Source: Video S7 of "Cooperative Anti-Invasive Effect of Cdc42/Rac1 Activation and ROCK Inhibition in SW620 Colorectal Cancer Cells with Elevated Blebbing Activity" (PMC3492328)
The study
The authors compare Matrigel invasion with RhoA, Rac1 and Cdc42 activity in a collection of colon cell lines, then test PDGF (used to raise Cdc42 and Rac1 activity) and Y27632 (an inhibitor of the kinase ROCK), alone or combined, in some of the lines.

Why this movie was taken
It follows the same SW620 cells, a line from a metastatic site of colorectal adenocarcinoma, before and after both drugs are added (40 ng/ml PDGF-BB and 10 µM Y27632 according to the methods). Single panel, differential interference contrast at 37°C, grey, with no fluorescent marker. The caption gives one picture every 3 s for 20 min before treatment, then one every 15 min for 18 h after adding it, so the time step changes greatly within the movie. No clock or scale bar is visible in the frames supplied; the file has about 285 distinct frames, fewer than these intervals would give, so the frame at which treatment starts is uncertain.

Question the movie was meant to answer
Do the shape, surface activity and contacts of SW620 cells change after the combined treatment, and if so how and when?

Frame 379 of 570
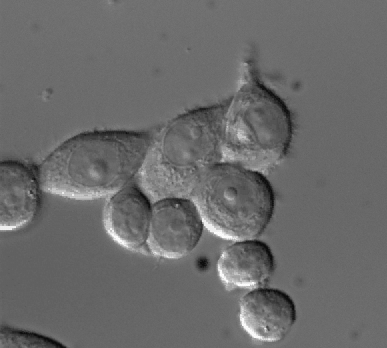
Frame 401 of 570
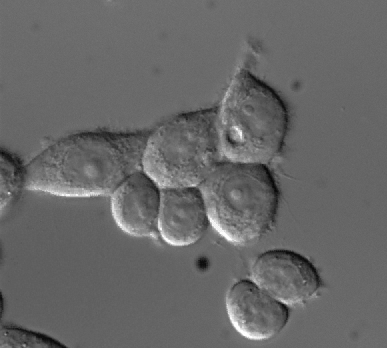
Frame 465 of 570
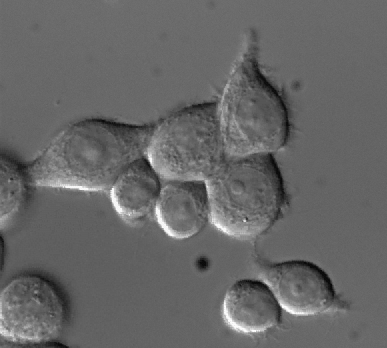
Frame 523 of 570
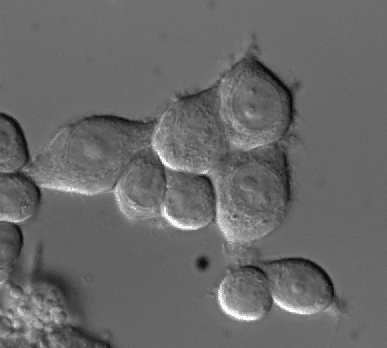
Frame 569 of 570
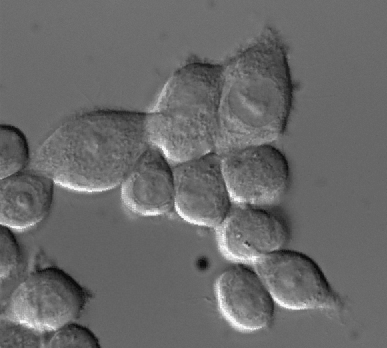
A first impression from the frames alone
Violent blistering with the ROCK inhibitor presumably present, followed by a fringed living cell in the same place. Seen: the cell stays round without a nuclear outline from about 439 to 504, is covered with blisters by 520-523, and a smooth, later fringed body occupies the place at 536-569 beside further rounded bodies. Established: apoptotic blebbing commonly depends on ROCK1 and is sensitive to Y27632, so an apoptotic reading fits poorly with effective ROCK inhibition. Inference: alternatives are a long mitosis ending in stormy blebbing and respreading, with or without cleavage; recovery after near-death; ROCK-independent blistering; or loss of drug potency late in the movie. A neighbour replacing a dead cell is not excluded.

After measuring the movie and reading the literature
Round cell blisters violently; a live cell follows
Hours after a drug that calmed surface blistering was added, one long-rounded cancer cell blistered violently and a smooth living cell then spread in its place, most likely because the cell was leaving a prolonged division, although whether it is the same undivided cell could not be proved.

What cannot be settled comes first: this is one unlabelled cell in one movie, with no chromosome, caspase or membrane marker and no z-stack, and the continuity test I could run came out partly against a single undivided cell.

The blistering itself is real. A flat cell rounds at about frames 415-421 and stays a large sphere for roughly a hundred frames with no nuclear outline. Its surface roughens from about 493; large blebs burst out at 522-524 and spheres cover it until about 535. At 536-537 a smooth body is there; it spreads, shows a nucleus-like oval and grows a fringe. If the caption's 18 h is right, each late frame is about 3 min, giving about 5 h round and 40 min of blistering; the figure's labels disagree with a uniform clock.

Is it one cell? A finger at the upper edge stays in nearly the same place throughout, and no frame is empty. Against this, the outer rim steps outward by 10-13 px at all four angles at frame 525 (usual step 2 px), as large as some steps in a true division, and at 536-541 a separate blebby body lies at the left frame edge beside the smooth one, no longer distinct by about 544. It could be a second daughter, a retracting part, or the remnant of a dead cell.

What is it? In 2 of 3 neighbouring divisions small blebs appear at cleavage and vanish within about five frames; the third is nearly bleb-free. So some blebbing at mitotic exit occurs after the drugs are added, and the target looks like a longer, more violent version. Abnormal or hidden division is my preferred reading (about 0.6). Death with replacement is next (0.22). Fading drug (0.08) and recovery from apoptosis (0.07) are less likely; neighbours stay spread. The first reader's ROCK argument is weak because inhibition need not be complete: a faint phospho-myosin band remains at 30 min. Any causal role of the drugs is untested.

The paper says treated cells stopped blebbing and flattened; its 12 h still contains the later cell without comment. The event is not reported. 0 of 4 other movies opened showed it, but they are too short to test.

Uncontrolled blebbing at metaphase exit with survival, sometimes as one cell, is published under electric fields, and ROCK inhibition is known to cause cytokinesis failure. What remains is one example in another cell line and treatment.

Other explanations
1. Within mitotic exit, division along the optical axis or across the frame edge versus failed cleavage: about 0.6 to 0.4. For division: rim step at 525, two bodies at 536-541. Against: no furrow resolved, and no separate cell distinct at the left after about 544.
2. Death of the blebbing cell, its remnant being the left-edge body, with another cell taking the place: about 0.22. For: shrinkage, discrete spheres, a smooth lobe at lower right from 522-526, the rim step, and the blebby left-edge body that disappears. Against: no lasting debris seen in frame after about 545, no arrival resolved, persistent finger.
3. Recovery after attempted apoptosis: about 0.07. For: spheres that resolve. Against: no stimulus applied or washed out; no marker.
4. Loss of Y27632 potency as sole cause: about 0.08 (may contribute). Other cells stay spread and fringed. Incomplete inhibition is compatible: Fig 3f shows phospho-MLC2 strongly reduced at 30 min with a faint band left on long exposure.
5. Focus or drift artefact: about 0.03. Neighbours stay sharp and the change runs over many frames, although the target itself is partly out of focus at 513-535.

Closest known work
Nearest, opened: PMC4444126 (passages read). HeLa cells under tumour treating fields reach metaphase then bleb uncontrollably at the expected time of exit; some die, some exit abnormally, some furrow, regress and coalesce into one binucleate cell; sham cells also bleb, less often and resolving faster. Same: blebbing at exit followed by survival. Differs: electric fields, chromosome markers. What is left as new: one unlabelled SW620 example with ROCK inhibitor and PDGF added.
PMC10185344 (passages read): ROCK inhibition causes cytokinesis failure and polyploidy in BRCA2-deficient cells. Same: drug class and possible failed cleavage; differs: no match to 'bleb' returned, genetic background.
PMC6170572 (passages read): HeLa cells recover from blebbing and re-fuse apoptotic bodies after a death stimulus is washed out; differs: stimulus, washout and reporters. It cites the work on caspase-cleaved ROCK I and apoptotic blebbing.
PMC3006339 (opened; no bleb passage returned): slippage versus death in mitotic arrest under antimitotic drugs.
PMC3179504 (search abstract only): transient blebbing that requires ROCK.

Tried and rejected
Duplicate-frame test: none found. Automatic bleb counting: failed positive control, about 25 before and after drug in a cell that plainly stopped blebbing. Texture and single-angle rim traces: confounded by focus and edges. Automatic finger column trace: contaminated by a neighbour's edge; images used instead. Four-angle rim test with a true division as control: step at 525 at all angles, against simple continuity. Left-edge occupancy numbers: fragmentary, not usable; the images were used. Area and nucleus counting: indecisive. Other movies: too short. SW620 mitotic timing search: no direct comparator.

